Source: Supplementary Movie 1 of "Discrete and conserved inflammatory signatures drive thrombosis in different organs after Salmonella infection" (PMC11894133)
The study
The authors infect mice with an attenuated strain of the bacterium Salmonella Typhimurium and study blood clotting in the spleen and liver, using stained tissue sections, flow cytometry and intravital microscopy (imaging organs in living, anaesthetised mice). They ask which cells and molecules are involved in each organ.

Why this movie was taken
It is the non-infected control for spleen movies of mice infected one day earlier. A male C57BL/6 mouse received fluorescent antibodies intravenously about 30 min before imaging. Red is CD49b, used here to show platelets; blue is Ly6G, marking neutrophils; grey is F4/80, marking macrophages and other monocytic cells. It is a single-panel time lapse on an inverted Leica SP8 microscope. The printed clock runs from 0 to 15.869 s; about 63 distinct images give roughly 0.26 s per image. Scale bar 25 µm. The lower part of the last frame is black.

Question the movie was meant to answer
Without infection, where are the red, blue and grey signals in the spleen, and how do they move or contact each other over this short time?

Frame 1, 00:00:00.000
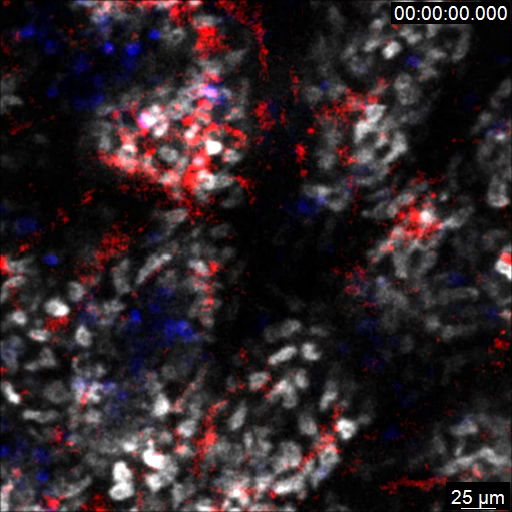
This is living red pulp in an uninfected mouse spleen, the baseline against which platelet gathering and clotting one day after Salmonella infection will be compared. Red pulp has an open circulation: blood leaves terminal arterioles, percolates through cords packed with macrophages, then squeezes through slits into venous sinuses. Macrophages inspect passing cells and remove aged or opsonised ones, and the spleen normally holds a large exchangeable platelet pool and some neutrophils. Antibodies injected into blood can therefore reach all three populations.

F4/80-positive cells, rounded or elongated, form dense clusters and bands that are probably cords; the F4/80-poor gaps may be sinuses, larger vessels or unlabelled tissue. Platelets already occupy this healthy tissue: grainy CD49b signal lies between macrophages, forms strands along gaps, and in one large cluster surrounds many F4/80-positive cells. That fits pooling and slow transit, though CD49b also marks NK cells, and signal alone does not show activation or clotting. Neutrophils are scattered, with loose Ly6G groups mostly in F4/80-poor areas; a few Ly6G signals overlap platelets or macrophages, which could mean contact, uptake or cells stacked in depth. The following seconds can test which platelets are held and which are passing through.

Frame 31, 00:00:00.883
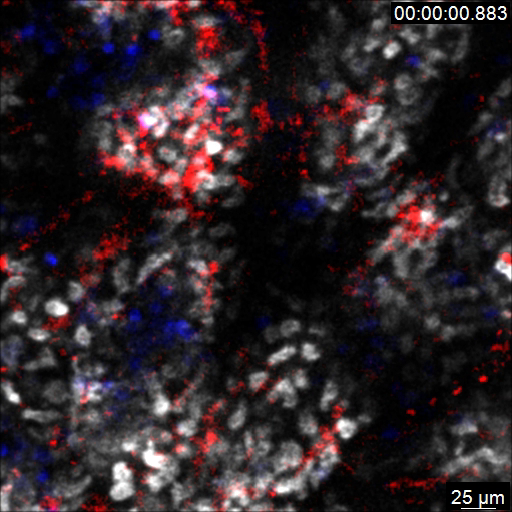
Blood is moving platelets through the open channels while the macrophage framework stays still. F4/80-positive cells keep their places and outlines over 0.9 s, and so do nearly all Ly6G-positive neutrophils, so the tissue is not simply shifting. In the F4/80-poor gap beside the large cluster, CD49b patches change arrangement from image to image. Across another gap, toward the lower right, a row of separate CD49b spots appears that was absent before. These spots are probably platelets or small groups carried along a narrow flow path, though one fast object sampled repeatedly during scanning could look similar. Direction and speed cannot be read at this sampling rate.

Inside the large cluster, CD49b signal persists around the same macrophages while its fine grain rearranges. That suggests platelets slowed or briefly held in the cord meshwork, with some exchanging or jostling, as expected of a pool. Under a second is too short to separate slow transit from firm adhesion.

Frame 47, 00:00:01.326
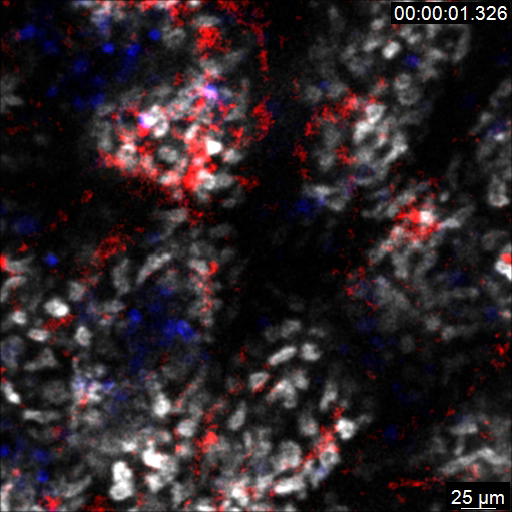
Platelets in the open channels are replaced within half a second, while those among the macrophages largely stay, so the healthy spleen holds a fast-passing and a slower platelet fraction side by side. The row of CD49b spots across the lower-right gap has gone, which supports the earlier reading of platelets, or one repeatedly sampled object, carried by flow. CD49b signal that bridged the gap beside the large cluster has also gone from its middle; patches now lie along both F4/80-rich borders. Platelets may be slowed there, as flow is generally slower near vessel walls and cord surfaces, but one new arrangement cannot show adhesion.

Inside the cluster, the densest CD49b patch keeps its place beside the same bright macrophage while smaller patches around it change shape, consistent with loose retention and exchange. The neutrophils stay put, including the two whose Ly6G signal overlaps CD49b or F4/80, so those overlaps outlast the passing platelets, though contact remains unproven.

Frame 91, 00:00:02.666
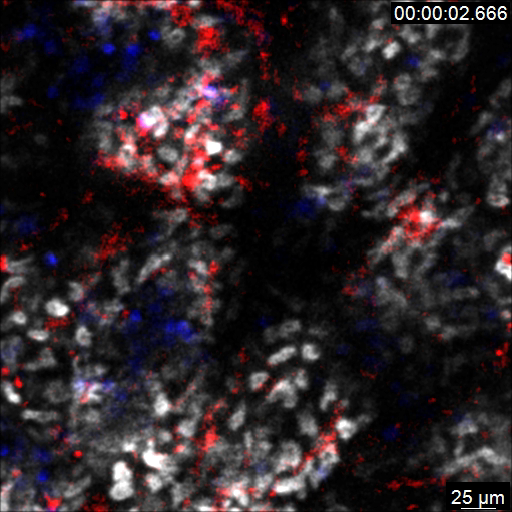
Platelets seem to linger along the channel's margins while others keep passing, which extends the slow fraction beyond the macrophage cords. Beside the large cluster, a CD49b patch on the channel border stays in place for over a second while its outline shifts, and the sparser patches on the opposite border thin but do not vanish. Slow flow near the wall or brief tethering could each explain this, as could continual replacement of platelets at one favoured site. At the cluster's lower edge, a CD49b patch extends into the channel and is largely gone by the end, so occupancy there is brief.

A few compact CD49b spots have appeared elsewhere, probably small platelet groups in transit, but they have not been followed long enough to call them aggregates. The dense patch beside the bright macrophage persists without clear growth, so this uninfected tissue shows pooling but no visible build-up. Macrophages and neutrophils hold position, including both overlapping Ly6G signals.

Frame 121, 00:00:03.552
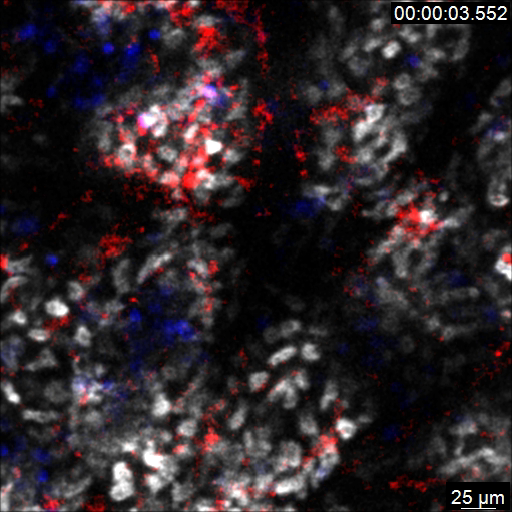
Platelets keep exchanging through the channel while the same sites along its edges stay occupied, which favours repeated slowing or replacement over build-up. On the border facing the large cluster, the lingering CD49b patch breaks into a looser string but is not swept away. Across the channel, CD49b signal becomes denser beside the F4/80-positive cells, so this side partly refills after its earlier thinning. Lower in the channel, a short curved CD49b strand appears and is gone within about half a second, as expected of platelets carried by blood.

Several compact CD49b spots from the last interval, including a pair among macrophages on the left, have also disappeared. This supports transit or loss from the imaged plane and argues against stable aggregates at those sites.

The densest patch beside the bright macrophage neither spreads nor disperses, but CD49b over the whole cluster is nearly a fifth weaker than at the start, while F4/80 and Ly6G keep their brightness. Label fading on platelets that stay, or slow net loss of platelets, could each explain this, so a balanced pool cannot be assumed. Macrophages, neutrophils and the Ly6G at both overlaps hold position, with no sign that neutrophils are moving toward platelets.

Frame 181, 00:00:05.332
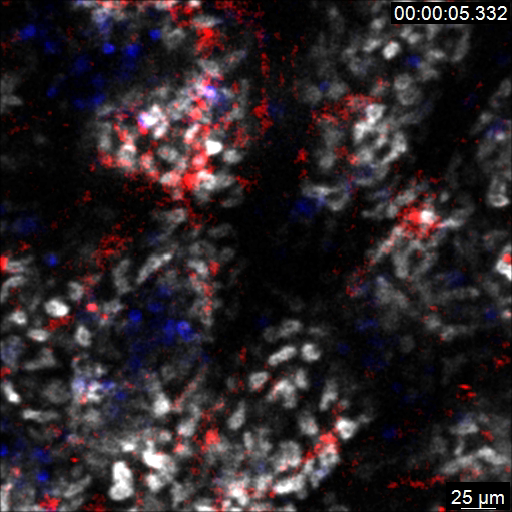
Platelets keep arriving and leaving through the open channels while those held along the channel margins and in the cords stay in the same places. In the channel beside the large cluster, CD49b patches briefly reach mid-channel near 4.0 s and have left by 4.4 s. By the end, two thin broken strands of CD49b run along the upper channel. One has followed the cluster-side margin since the start, so it probably marks platelets slowed along the wall; the other is new and probably shows platelets in a flow path. The patch on the border facing the cluster is still there and has become compact again, while the opposite border thins. Both sites therefore tend to slow or hold platelets, but their changing outlines still allow turnover.

In the lower-right gap, CD49b spots appear near 4.0 s, vanish, and give way to short streaks at 5.3 s. Their return on the same oblique line strengthens the case for a regular flow route; the streaking probably reflects movement during scanning.

The densest cord patch keeps its place without growing, but CD49b over the cluster is now more than a quarter weaker than at the start, from label fading, net loss or both. Macrophages and neutrophils stay in place, and Ly6G at both overlaps persists without visible platelet recruitment around them.

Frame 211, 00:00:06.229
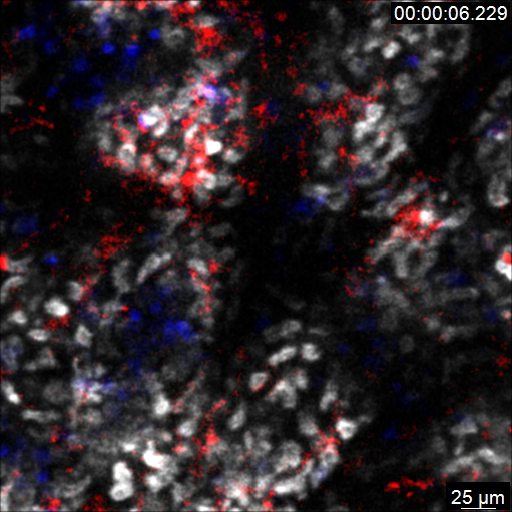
Platelets continue to cross the open channels in short-lived groups, while a few sites along the channel margins and beside the macrophages stay occupied. On the channel border opposite the large cluster, CD49b signal gathers into a dense string by 5.8 s, then breaks into sparse grains by 6.2 s. Such rapid reversal favours a passing or briefly slowed group over a growing aggregate. In the upper channel, the newer of the two CD49b strands has gone by 5.8 s and only scattered spots occupy that side at 6.2 s, as expected of flowing blood; the strand along the cluster-side margin remains, so platelets there are slowed or steadily replaced. Another short strand appears in the F4/80-poor area left of the cluster, possibly a further flow route.

Below the oblique flow route in the lower-right gap, a separate thin CD49b strand has kept one line since the start. It brightens at 6.2 s while the oblique route carries no bright spots. This strand behaves like slowed or repeatedly replaced platelets in a narrow space, unlike the flickering route above it.

Within the cluster, CD49b signal beside the bright macrophage briefly fills out, then becomes grainier again, which fits loose retention with exchange. Macrophages, neutrophils and Ly6G at both overlaps remain in place.

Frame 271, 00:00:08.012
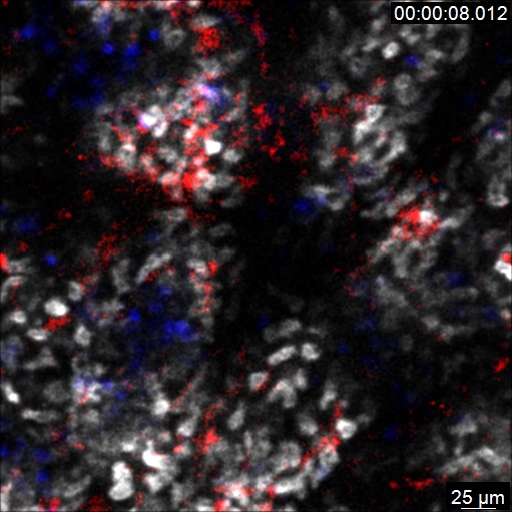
Platelets are held longer at some sites than others, while blood keeps renewing those in the open channels. On the border facing the large cluster, the long-lived CD49b patch stays anchored at its upper end, and by 8.0 s a looser group extends from it into mid-channel. Platelets may be collecting there, peeling away or simply passing close by. A dim Ly6G signal persists beside this patch, possibly a neutrophil slightly out of focus that disturbs local flow, but contact is unresolved. Two mid-channel spots at 6.7 s and a strand near the opposite border at 7.1 s are both short-lived, as expected of transit.

Along a narrow curved path bordering the central Ly6G group, compact CD49b bodies appear at different points at 6.7, 7.1 and 7.5 s. Earlier spots lay on the same path, so this is probably a small flow route that carries platelets past neutrophils without leaving them attached.

In the lower-right gap, the separate thin CD49b strand dims by 6.7 s but keeps its line, so its brightening at 6.2 s did not become sustained build-up. The short strand left of the cluster has gone.

CD49b also persists around a bright macrophage in the cords across the channel, so retention is not unique to the large cluster. Macrophages and neutrophils remain in place.

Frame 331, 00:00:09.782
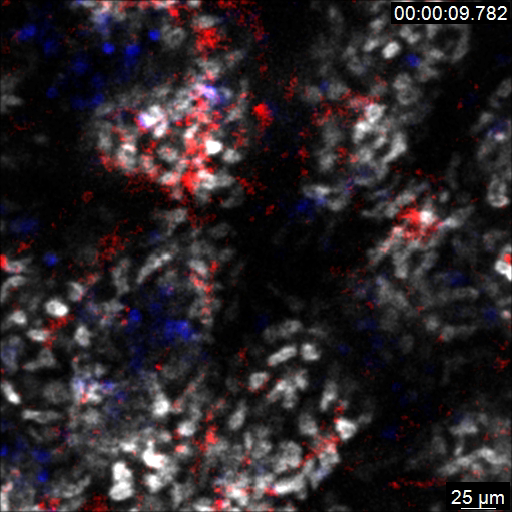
Flow clears platelets from mid-channel while one site on the channel border keeps its own, so holding there seems local. The looser CD49b group that reached into the channel at 8.0 s has gone by 8.5 s, but the patch above it stays and is compact through 9.8 s. This argues against the loose group having been the start of a growing aggregate; it was probably passing or peeled away. The site has now been occupied since the start, almost ten seconds, without lasting enlargement, so weak tethering or a sheltered pocket of slow flow is plausible, though individual platelets could still be exchanging. Unlike CD49b in the large cluster, which has lost about a third of its strength, the signal at this border site has not weakened. That fits a supply of new platelets there.

A short CD49b strand passes above the large cluster, beside the Ly6G group, near 8.9 s and is gone by 9.3 s; the neutrophils there do not move in response. In the lower-right gap, a compact CD49b body lies beside the thin stationary strand at 8.5 s and has gone by 8.9 s, leaving the strand a fine line. CD49b persists in the cords, and macrophages and Ly6G at both overlaps stay in place.

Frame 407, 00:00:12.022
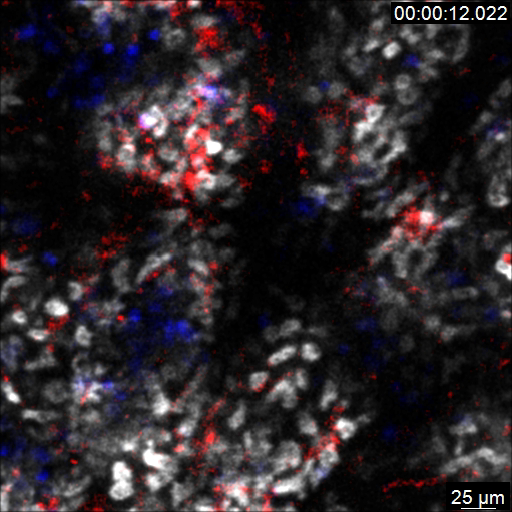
Platelets continue to pass through the channel while the site on the border facing the large cluster keeps its own, now for twelve seconds. That patch stretches into a hook by 11.1 s, shrinks by 11.6 s and lengthens again by 12.0 s without net growth, as expected if loosely held platelets shift in the flow or are exchanged. A compact CD49b body farther along the channel at 10.2 s is gone by 10.7 s without visibly enlarging the patch; at roughly 7 µm it is too large for one platelet, so it may be a platelet group or a passing CD49b-positive NK cell. Grains near the opposite border gather into a small group at the end, at a site that has held some CD49b almost throughout, so platelets slow on that side too.

In the lower-right gap, the thin stationary strand again looks longer and more continuous. Slow platelets along a wall or in a narrow space would look like this. Fine strands also persist between macrophages in the lower cords, probably platelets held in or threading through narrow spaces.

Macrophages and neutrophils hold steady. Ly6G persists at both overlaps, but CD49b at the left one is now little more than half its starting level.

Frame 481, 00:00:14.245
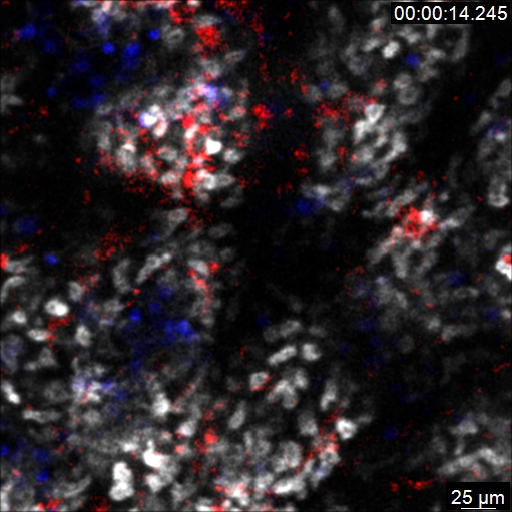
Platelets still move through the channel without accumulating, while the site on the border facing the large cluster has stayed occupied for more than fourteen seconds. Its CD49b patch shrinks by 12.5 s, loosens into grains trailing along the channel at 12.9 s, then becomes compact again without net growth. This again favours weak holding or turnover over a building clot. The small group near the opposite border thins and reappears, so that site may be refilled rather than firmly occupied.

Two compact CD49b bodies appear lower in the channel at 13.3 s and are gone by 13.8 s. They measure about 4 and 5 µm, larger than expected of single platelets, so they are probably small platelet groups in transit, though small CD49b-positive NK cells are possible.

Inside the cluster, a dense CD49b spot above the bright macrophage persists from about 12.9 s, possibly newly slowed platelets. In the lower-right gap, the thin strand shortens but keeps its line. Macrophages and neutrophils stay put. At the left Ly6G overlap, CD49b has fallen by about two thirds while Ly6G has hardly changed, so a stable platelet-neutrophil attachment there is not supported, although part of the fall could be label fading.

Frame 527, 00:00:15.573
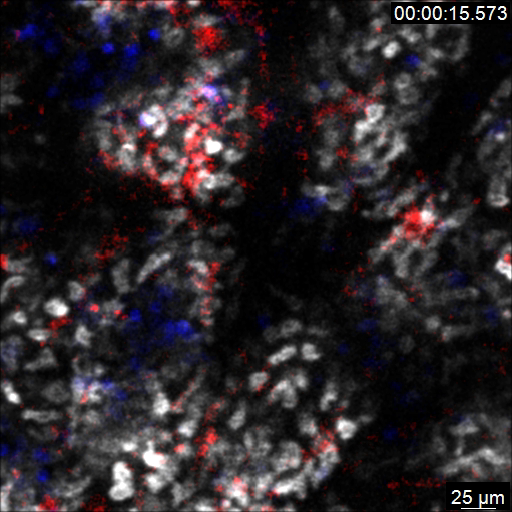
Platelets held loosely in the cords continue to redistribute while blood clears those in mid-channel, so nearly 16 s pass without visible clot growth. The dense CD49b spot above the bright macrophage spreads by 15.1 s and is no longer distinct by 15.6 s, which suggests that the newly slowed platelets there were held for only two to three seconds. CD49b nevertheless remains around the same macrophages, as expected of a pool whose members shift or exchange. Across the cluster it is about 40% weaker than at the start, with F4/80 unchanged, so label fading or slow net loss accompanies any exchange.

On the border facing the large cluster, the long-lived patch stays compact at 14.7 s, then loosens into sparse grains, again favouring weak holding or turnover. Compact mid-channel spots at 14.7 s are gone by 15.1 s, and the thin strand in the lower-right gap dims along its line. Beside the central Ly6G group, CD49b spots sit at the end of the narrow curved path where such spots have come and gone before; one new compact body lies a little farther from the neutrophils.

Macrophages and neutrophils keep their places, with no visible neutrophil recruitment to platelet-rich sites. This baseline therefore combines platelet pooling with rapid transit, though such a short record cannot exclude slow adhesion.

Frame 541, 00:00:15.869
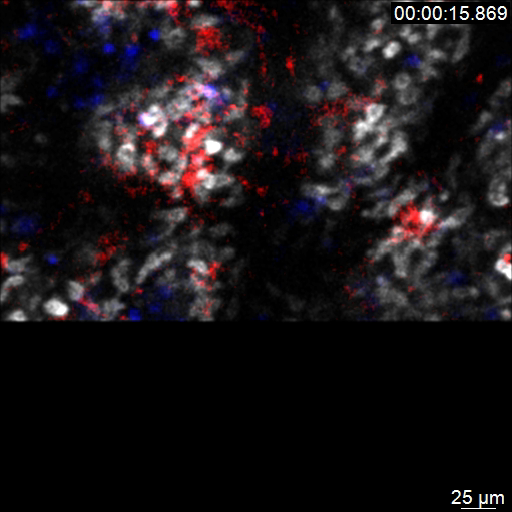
Platelets are still passing through the healthy red pulp while the slower cord pool stays in place, and the last 0.3 s shows no clot forming. The compact CD49b body that lay a little away from the central Ly6G group has gone, and a short oblique CD49b strand now occupies its place, as expected of platelets in transit. A smaller CD49b spot still lies beside the nearest neutrophil, and another has appeared farther along the narrow curved path, so platelets continue to use this route; whether any touch the neutrophil is unresolved. New compact CD49b spots appear in the upper channel and in the F4/80-poor area at the far right, too late to be followed.

On the border facing the large cluster, the loosened patch is compact again, so its grainy phase was not dispersal. This site stays occupied but has not grown over the record, which fits weak holding or steady replacement. CD49b also persists beside the bright macrophages on both sides of the channel.

Visible macrophages and neutrophils hold position, including Ly6G at both overlaps. The lower tissue was not recorded in this last, incomplete scan, so the fate of the lower-right flow route is unknown.

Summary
Red pulp filters blood through macrophage-rich cords and open channels, and here it sorts platelets into fast and slow fractions. F4/80-positive cells form a stationary framework from 0 to 15.9 s. CD49b signal, mostly platelets, is replaced in mid-channel between successive images, about 0.44 s apart: bodies at 13.3 s are gone by 13.8 s. Spots also recur along an oblique lower-right route and a narrow curved path beside the central Ly6G group. Among macrophages, CD49b persists while its grain rearranges over about 1–3 s, as expected of platelets slowed and exchanged in a pool. Sites on both channel borders and a thin lower-right strand stay occupied almost throughout, without net growth. CD49b in the large cluster nevertheless falls by about 40% while F4/80 and Ly6G stay constant; label fading on retained platelets or slow net loss could cause this. Neutrophils neither migrate visibly nor gather at platelets. Platelets therefore pool and pass through without visible clot growth, although 16 s cannot exclude slow adhesion.

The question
The movie answers this partly. Location is clear from 0 s onward: platelets lie among macrophages, along channel borders and within channels; neutrophils are scattered or loosely grouped, mainly in F4/80-poor areas; macrophages form clusters and bands. Motion is also clear in kind: comparing 0.9 with 1.3 s, and 13.3 with 13.8 s, shows platelet turnover in channels, while 0, 6.2, 12.0 and 15.9 s show stationary macrophages and neutrophils. Speed and direction of the passing platelets are unresolved at 0.44 s per image. Contacts are suggestive only: in the upper tissue nearly half the CD49b area borders F4/80, about twice chance, whereas CD49b borders Ly6G no more than chance. Ly6G persists at two overlaps, but CD49b at the left one falls by more than half, and one optical plane cannot separate touching from stacking. The lower tissue is missing at 15.869 s.

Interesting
The channel-border site facing the large cluster keeps platelets for nearly 16 s without growth, beside a dim Ly6G signal. Its CD49b does not weaken, unlike most stationary CD49b, which suggests refilling by new platelets, through weak tethering or a sheltered pocket of slow flow. I am sure of persistence, unsure of cause. Photobleaching the patch and measuring its refilling, with a vessel-wall label, would distinguish holding from replacement.

Stationary CD49b loses roughly 30% of its brightness while passing spots dim by only about 7%. Label fading on platelets that stay in the scanned plane is the simplest guess, which would mean many cord platelets remain for seconds or longer; net loss is the alternative. Repeating the record at lower laser power, with a second platelet label such as CD41, would test this and reduce confusion with NK cells.

Neutrophil groups stay still in F4/80-poor areas, even beside the curved path that platelets use repeatedly. They may be adhering inside sinuses or residing in slow-flow tissue; other work describes resident neutrophils in mouse red pulp (PMC8089477). Immobility over 16 s is clear, but residence is a guess. Longer three-dimensional imaging with an endothelial label and plasma dye could place them and show whether they leave.

